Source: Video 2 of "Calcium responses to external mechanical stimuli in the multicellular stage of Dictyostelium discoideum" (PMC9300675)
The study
The authors use genetically encoded calcium sensors to follow cytosolic calcium in the social amoeba Dictyostelium discoideum, which switches from single cells to a multicellular form when starved. They film development in wild-type and mutant cells and, in separate experiments, test responses to touch.

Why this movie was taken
It is the first half of a long recording of undisturbed development. The cells express GCaMP6s (green, brighter when calcium rises); no mutation is named for this movie, so they are taken to be the wild-type AX2 strain. They were spread on water agar without food and covered with liquid paraffin. Left, transmitted-light (DIC) image; right, GCaMP6s fluorescence of the same field, by epifluorescence. Where tissue becomes thicker, green can look brighter without a rise in calcium. The clock shows hours since starvation, from 2 h to 7 h. Images were acquired every 20 s, but the file may not keep every one. Scale bar 1 mm.

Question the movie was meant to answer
How do calcium signals behave across the cell population over these hours, in time and space, and how do they relate to any changes in how the cells are arranged?

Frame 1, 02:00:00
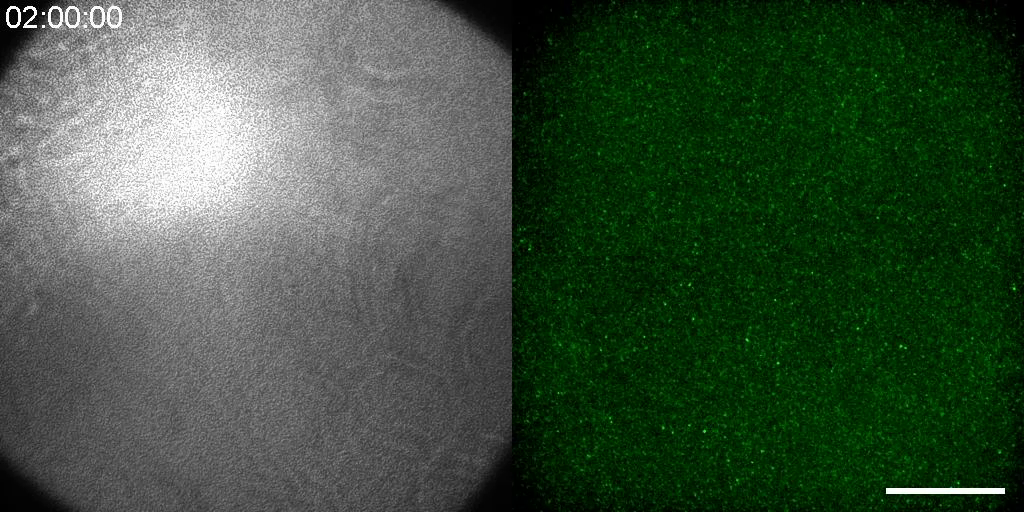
Starved Dictyostelium amoebae are being filmed as they move from solitary life toward a multicellular body. Without food, cells stop dividing and switch on the genes for cAMP signalling: the receptor cAR1, the adenylyl cyclase ACA and secreted phosphodiesterase. From other work, a cell that senses extracellular cAMP makes and releases more, then adapts while phosphodiesterase clears the signal, so pulses relay outward as waves every several minutes and cells crawl toward their source. Receptor stimulation also raises cytosolic calcium, by entry across the plasma membrane and release from internal stores. GCaMP6s therefore reports calcium directly and cAMP relay only by inference; the movie asks when cells begin to share calcium signals and whether this precedes their gathering.

At 2 h the population is still an unaggregated lawn. Transmitted light shows an evenly grained layer with no streams or mounds, and GCaMP6s is low and nearly uniform, with no band or centre of raised calcium. Scattered cell-sized points stand out, with no obvious order among neighbours; they may be cells with brief calcium rises, but one frame cannot separate these from cells that carry more sensor or are rounded. Most cells probably do not yet have enough relay machinery to coordinate.

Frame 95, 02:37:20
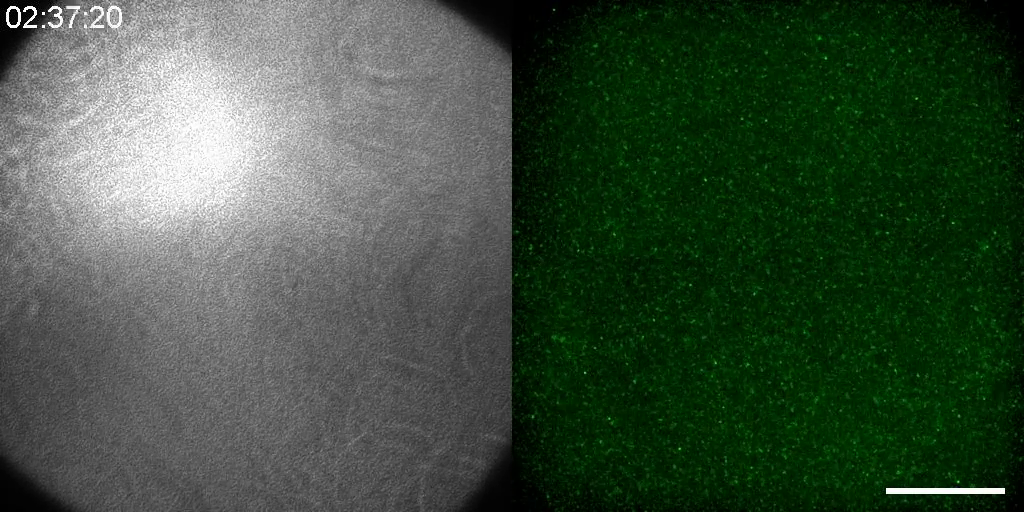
The cells are still acting as individuals: 37 minutes on, neither calcium nor cell position shows any shared order. Transmitted light shows the same even lawn without streams or mounds, and GCaMP6s forms no band, ring or spreading patch, so there is no sign yet of a population-wide relay, though a brief wave could fall between the moments sampled. Cells are probably still building up cAR1, ACA and phosphodiesterase.

Bright cell-sized points persist, but in a changing scatter. That fits brief, unsynchronised calcium rises, yet crawling amoebae with more sensor would also reshuffle the pattern over minutes, so the question left open at 2 h remains.

The lawn's overall GCaMP6s signal falls slightly, mostly in the first few minutes, then holds roughly level. Calcium may be settling after the disturbance of plating, but sensor bleaching or a focus shift could do the same, so the dip is weak evidence for a change in calcium.

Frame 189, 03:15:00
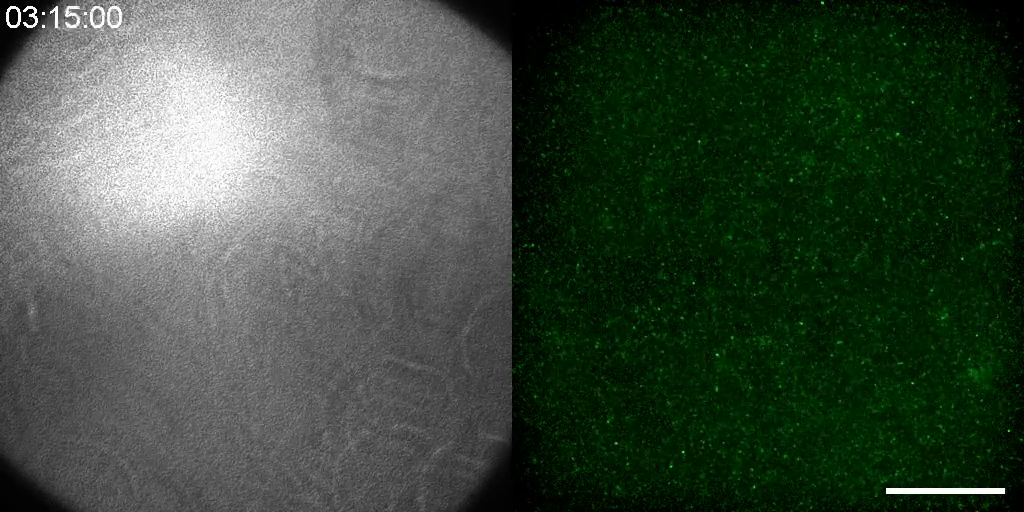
The cells are probably beginning to share calcium signals by the end of this interval. Until about 3:05 bright single cells stay scattered without order, and neighbours brighten together no more than chance. From about 3:12, however, a broad, faint band of more numerous bright cells shifts across the lawn from the left, reaching the right half by about 3:17. It is weak and ragged, so one passage does not establish a regular wave, but a front that crosses millimetres in minutes is too fast for crawling amoebae and fits cAMP being relayed from cell to cell, with each cell raising calcium as it responds.

A hazy patch of raised GCaMP6s, roughly 0.2 to 0.3 mm across, also stands out near the right margin at 3:15. That site has already flickered brighter and dimmer over the preceding minutes, which fits a local group firing more than once. Transmitted light shows no mound or stream there.

The lawn's diffuse signal falls, more clearly after about 2:56, making the bright cells stand out more. Lower resting calcium could explain this, but so could bleaching, focus drift or less sensor per cell.

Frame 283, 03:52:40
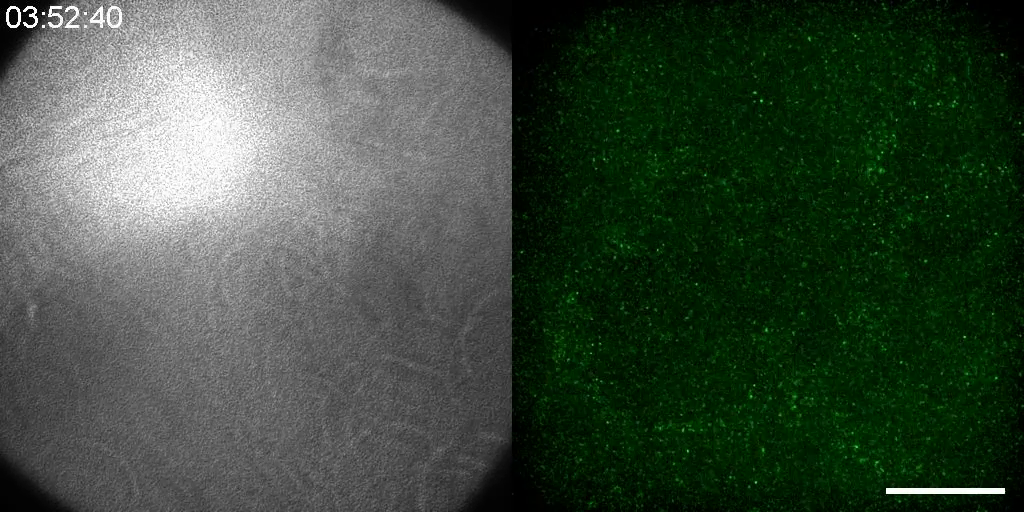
Calcium waves now sweep the whole lawn. From about 3:36 a curved front of brightened cells starts near the left of centre, widens, and travels toward the right and lower edges, and new fronts follow about every 4.6 minutes; weaker fronts earlier in this interval came about 5.7 minutes apart. The fronts move at roughly 300 to 550 µm per minute with crests about 2 mm apart, far faster than cells crawl, so a relayed signal is passing through nearly stationary cells. The loose groups of bright cells at 3:52:40 are pieces of such crests, caught as the wave curling around the left of centre meets others.

The most likely signal is cAMP, relayed now that cells have enough cAR1 and ACA, with calcium rising in each responding cell. In the same study's movie of cells lacking IplA, an ER calcium channel, no periodic front appears, which supports reading the fronts as calcium rather than crowding.

The wave near the left-of-centre site turns about its origin, like the spirals described for cAMP (PMC10027319). The patch near the right margin also keeps flashing, and wave arcs emerge close to it, so a local pulsing source there is likely. Transmitted light still shows a flat lawn.

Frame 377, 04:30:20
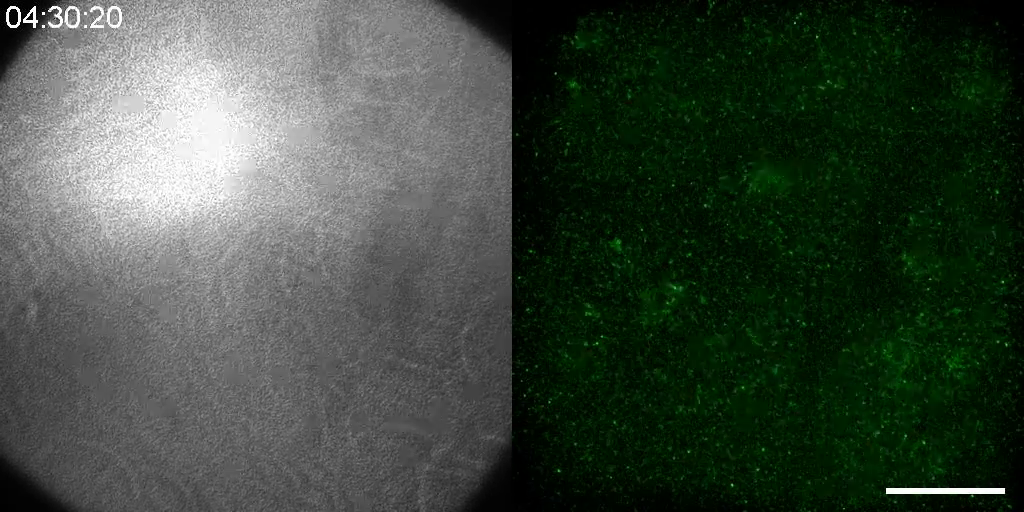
The calcium waves keep returning and speed up their rhythm while future aggregation centres take shape. The groups seen at 3:52 faded by 3:59 because the wave moved on; similar crests come back along nearly the same lines about every 4.3 minutes, and every 4 minutes by 4:24. Complete arcs then expand around a left-of-centre site and a lower-right site and meet between them. Rings now crowd closer behind one another near the centres.

From about 4:17 faint patches hold their place, and by 4:24 to 4:30 several stand out: one roughly half a millimetre across at the lower right, one left of centre, and a hazy one above the centre. Each stays bright when averaged over a whole wave cycle, so it is probably the start of cell gathering rather than a pulse. In the same study, cells lacking IplA form similar fixed patches without any travelling waves, which supports crowding, and transmitted light begins to show a faint dark spot at the site above the centre. The lawn between the patches dims along lines where territories will part, probably as cells start to leave.

The cells therefore share a rhythm for at least half an hour before they visibly collect, as expected if each passing cAMP wave gives them a direction to move.

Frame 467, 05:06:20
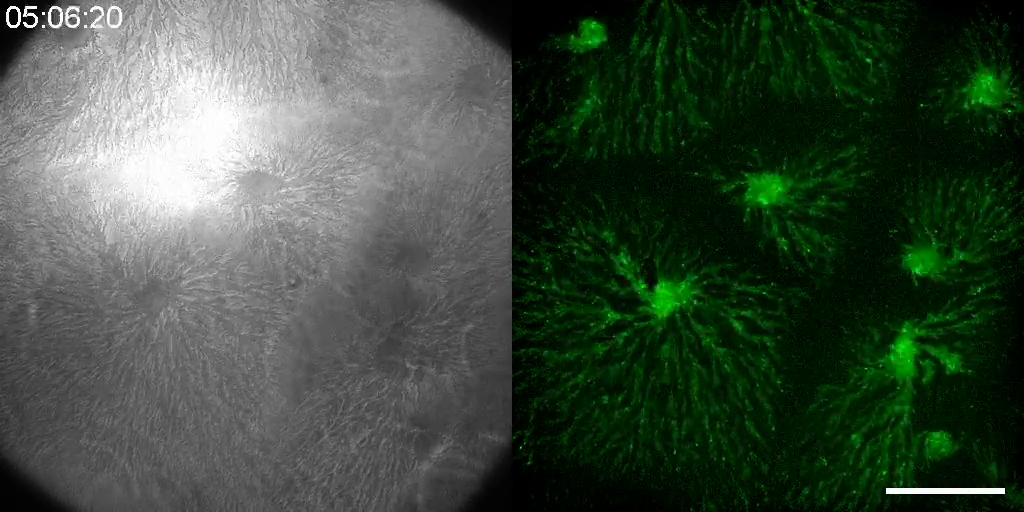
The cells are now aggregating around rotating calcium waves. At the left-of-centre site and at the one above the centre, a bright arm of GCaMP6s turns about the middle, in opposite senses in the two, and winds outward as a spiral. Crests pass about every 3.4 to 4 minutes and run outward at only about 180 to 220 µm per minute, roughly 0.6 to 0.8 mm apart, so the waves have become more frequent, slower and more tightly spaced than before gathering. Other work finds the same change in cAMP waves as aggregation begins, and links it to faster circulation at spiral centres (PMC10027319).

Cells move the opposite way. They line up radially by about 4:42, clear streams form by 4:54, and by 5:06 these reach more than a millimetre out. Streams at the top converge toward a centre outside the field. Territories meet at depleted gaps, where cells have probably been recruited in opposite directions. From other work, cells climb each cAMP wave, release cAMP from their rear and adhere head to tail, so followers join streams.

The slow brightening of centres and streams probably reflects packed cells, but the moving crests on top of it are calcium responses.

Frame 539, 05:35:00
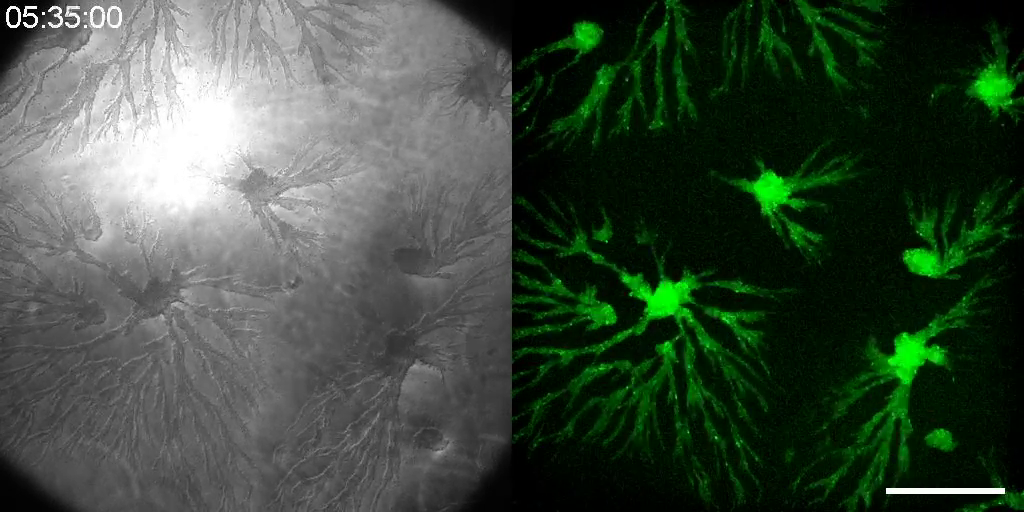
The aggregating cells are condensing sideways, merging many thin files into fewer, thicker branching streams, while calcium waves run outward along them. Between 5:06 and 5:35 the gaps between branches empty in both channels and the streams' outer tips move inward only modestly, so cells are joining neighbouring streams faster than whole territories shrink. Cells probably turn toward cAMP from adjacent streams and hold on through adhesion proteins such as CadA and csA, known from other work.

In the lower streams of the left-of-centre territory, crests of GCaMP6s leave the centre about every 3.8 minutes and travel outward at roughly 200 to 280 µm per minute, while cells and clumps drift slowly inward. That opposition is what chemotaxis toward each arriving wave predicts, and cAMP waves also travel outward through streams in other work (PMC6478855). The crests are fainter than in the lawn and break into bright points, so some of those points are cells firing as a wave passes.

The large territory is also subdividing. From about 5:16 a secondary clump gathers to the left of its main centre, and by 5:35 it has its own converging streams. It may be a new pulsing source, or a stream cut off from the main centre. The main centres become compact as their GCaMP6s signal climbs, which packing could explain.

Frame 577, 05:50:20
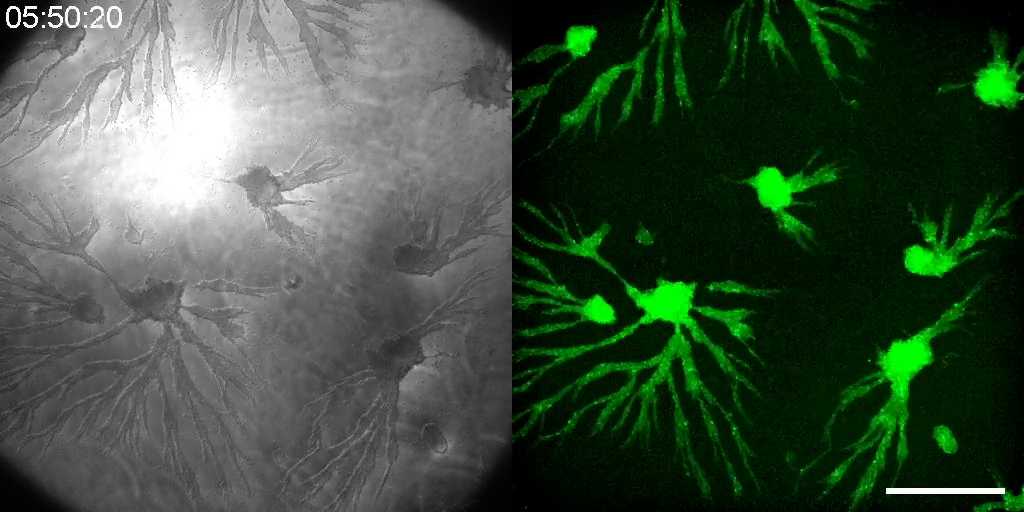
The streams are now delivering cells into the centres, which round up into early mounds. The centre above the middle of the field shows this best: its outline becomes smoother and more compact while its streams shorten. The lower-right centre absorbs a lobe on its right side, and its left-hand branches gather toward one trunk. The left secondary clump is compact by 5:48 and still has streams converging on it, so it is behaving as an independent centre, though its origin stays unclear.

Calcium waves continue outward through the streams as cells move in. Crests are clearest near the bases of the left-of-centre mound's lower streams and in the lower-right trunk, passing along the former about every 3.8 minutes at roughly 200 µm per minute; they are hard to follow in the thin outer branches. GCaMP6s in the thick mounds approaches saturation, which hides any pulses there.

Not every stream stays connected. The right-hand stream of the large left-of-centre aggregate separates at its base by about 5:42, and the gap persists to 5:50. Cells at its head probably entered the mound faster than followers replaced them; in other work, the secreted counting factor promotes such breaks by weakening adhesion and raising motility.

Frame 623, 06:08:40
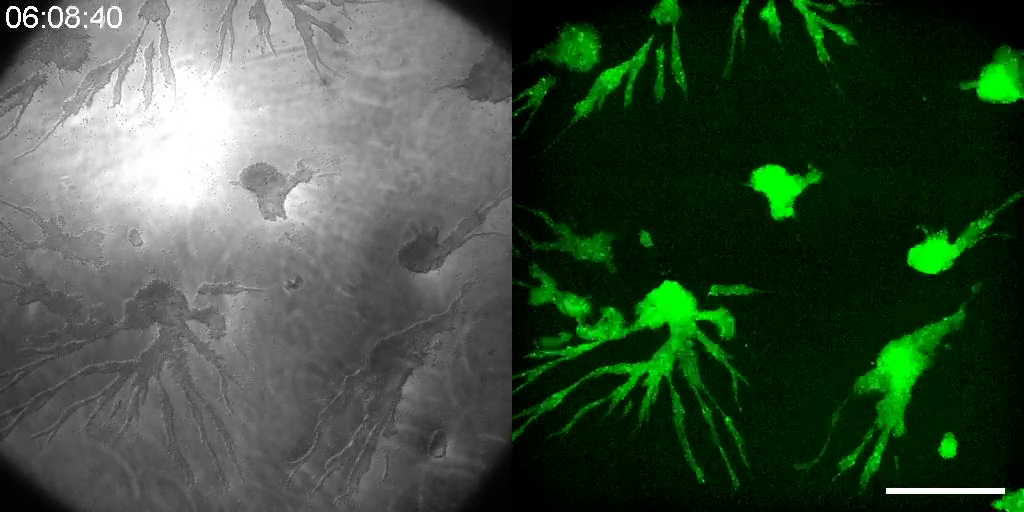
Aggregation is no longer simple inward collapse: some centres keep condensing while others loosen, even though calcium waves still run. The mound above the middle takes in most of its two remaining streams. The left secondary clump does the opposite, spreading from about 5:56, opening into a ring-like arrangement near 6:03 and breaking into curved clusters by 6:08, so my reading of it as a stable independent centre no longer holds. The upper-left aggregate also widens and dims. The node above the left clump separates from the main centre by 5:56, then flattens.

Crests of GCaMP6s travel outward through the lower streams of the main centre and down the lower-right trunk at about 140 to 150 µm per minute, every 4 to 5 minutes, slower than during streaming. The loosening therefore began while relay was still working, which makes weakened adhesion or competing sources more likely than a simple loss of signal. In the ring, a bright arc shifts from the side facing the main centre to the lower edge between about 6:03 and 6:06. That fits a wave circling the ring, but no full turn is followed.

The overall fall in GCaMP6s in spreading groups fits thinner tissue. The lower-right centre elongates along its streams rather than rounding up.

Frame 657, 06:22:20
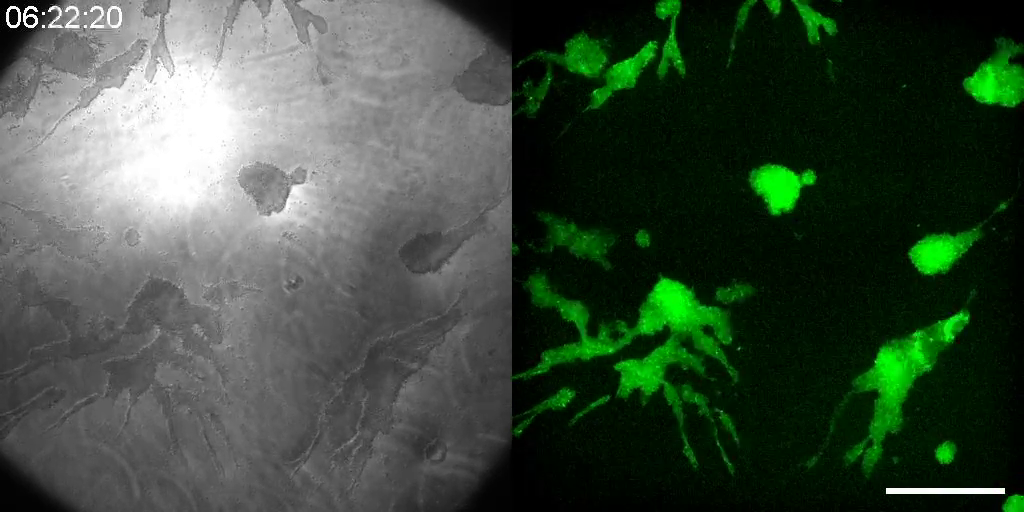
The large left-of-centre aggregate is splitting into smaller groups as its stream network fails, and its calcium waves fade at the same time. Cells from several lower streams pool at their junction rather than continuing into the mound; by 6:16 this junction is a broad clump joined to the mound only by a weak bridge on its right side. Its outer streams then break into isolated pieces. Regular outward crests can no longer be followed there, so relay from the main centre has probably weakened, although dimmer, softer tissue may hide small waves. Some cells of the dispersed left clump rejoin the main territory, forming a strand to its left-hand stream. The mound above the middle rounds up, leaving a small bud, while the upper-right aggregate becomes lobed and dimmer. A small isolated clump briefly opens into a ring near 6:16.

The lower-right aggregate is different. From about 6:15 narrow calcium waves start near the tip of its upper arm and travel toward the body at about 100 µm per minute; new ones leave the tip near 6:19 and 6:22 while the last is still on its way. They move much faster than the tissue, which rules out a crowded ridge. Waves entering from a tip mean that the arm now has its own pacemaker, and cells there may be drawn toward the tip instead of the body.

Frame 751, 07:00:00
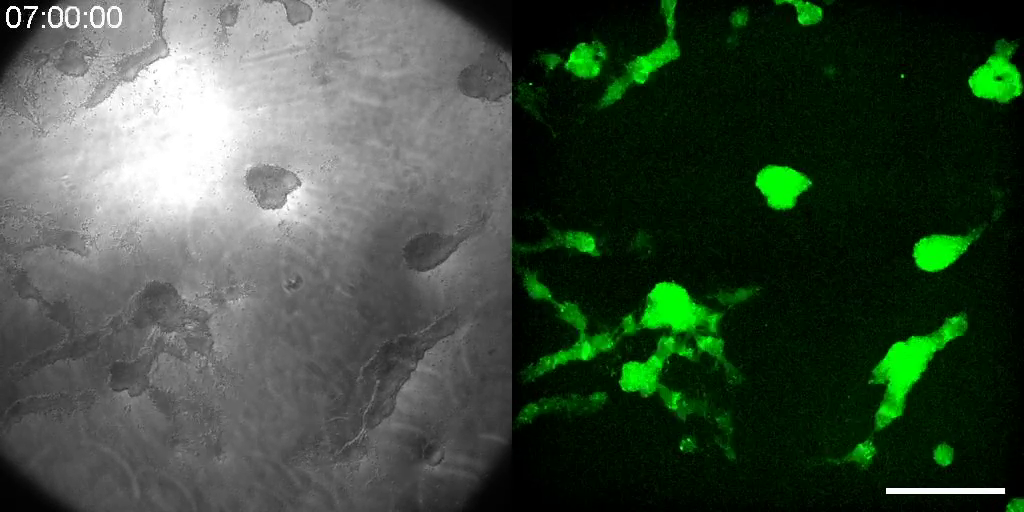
The aggregates are now recondensing, mostly after about 6:41, as calcium waves return. Until then many streams broaden, blur and lose outer branches; waves in the lower-right arm fade by about 6:33 and few are seen elsewhere, though softer focus may hide weak ones. From about 6:36 to 6:42 waves restart, and by 6:48 the remaining cells contract into clumps joined by thin strands. The pooled junction below the left-of-centre mound rounds up into a second mound by 7:00, supporting the split, and pulses as a bright ring of its own. The loosened left clump partly re-forms. The mound above the middle absorbs its bud, and the lower-right aggregate draws in thin side streams and thickens.

The bands crossing the strands are travelling calcium waves. They leave the left-of-centre mound and the lower-right body at only about 85 to 90 µm per minute; in the lower-right tail they recur about every 4.4 minutes, so a band at the same place at 6:53 and 7:00 is a later wave, not a ridge. In the lower-right upper arm their direction has reversed, now running from body to tip, so the body has regained control. The upper-right aggregate opens into a persistent ring, where waves start beside the hole and sweep outward; circulation around it remains possible but unproven.

Renewed cAMP relay and adhesion probably pull the scattered cells together. Saturated mounds hide pulses inside them.

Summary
Starved Dictyostelium cells turned from a lawn of individuals into separate aggregates, led by travelling calcium waves. From other work, cells relay cAMP pulses, crawl toward their source and adhere into streams; cAMP receptor stimulation also raises cytosolic calcium, which GCaMP6s reports.

Until about 3:05 bright cells were scattered without shared order. A faint front crossed the lawn from about 3:12, and from 3:36 clear waves swept the whole field. By 4:24–4:30 fixed patches marked future centres, probably through early crowding. Rotating spirals ran at two centres as cells aligned (4:42) and formed streams (4:54). Streams merged into trunks (5:35) and fed early mounds (5:50), with waves running outward along them.

From about 5:56 some aggregates loosened, and by 6:16 the large left-of-centre territory was splitting and its waves fading. Waves returned from about 6:36–6:42, and cells recondensed after about 6:41, so 7:00 shows compact mounds, an elongated body and a ring. No tip or slug was evident.

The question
Calcium went from uncoordinated rises in single cells to repeated waves shared by the whole population, more than an hour before streams appeared. The period shortened from about 5.7 minutes (3:04–3:36) to 4.6 (3:36–4:00), 4.0 (4:24–4:48) and about 3.4 (4:48–5:20). The waves slowed from about 300–550 to about 180–220 µm per minute and their spacing shrank from about 2 mm to 0.6–0.8 mm as targets and spirals took over, as reported for cAMP waves (PMC10027319). Waves moved outward while cells moved inward. Later waves along strands were slower, about 140 µm per minute near 6:00 and 85–90 near 7:00. The steady brightening of centres and streams follows cell packing and cannot be read as higher calcium.

In the same study's movie of cells lacking the ER calcium channel IplA, no such waves were found, yet cells formed patches, streams and mounds. The waves therefore report calcium, but this IplA-dependent calcium rhythm is not essential for gathering; cAMP, not imaged here, is the likely guide.

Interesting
First, two neighbouring centres carried spirals turning in opposite senses. They may be the two ends of one broken wave, as other work has seen for cAMP spirals; this is a guess. Breaking a wave with light-activated cAMP production while imaging calcium would test it.

Second, the left-of-centre aggregate split, and its pooled stream junction became a second mound. Loosening began while waves still ran, they then faded, and their return coincided with recondensation. Counting-factor-weakened adhesion or competing sources could explain the split, and softer focus may exaggerate the pause. A cAMP sensor, countin mutants and imaging in depth would help separate these.

Third, waves in one arm of the lower-right aggregate ran from tip to body at 6:15–6:33 and from body to tip after about 6:48, so control passed between pacemakers. Whether cells reversed with the waves is unknown; tracking sparsely labelled nuclei beside a calcium-insensitive red protein would show it.

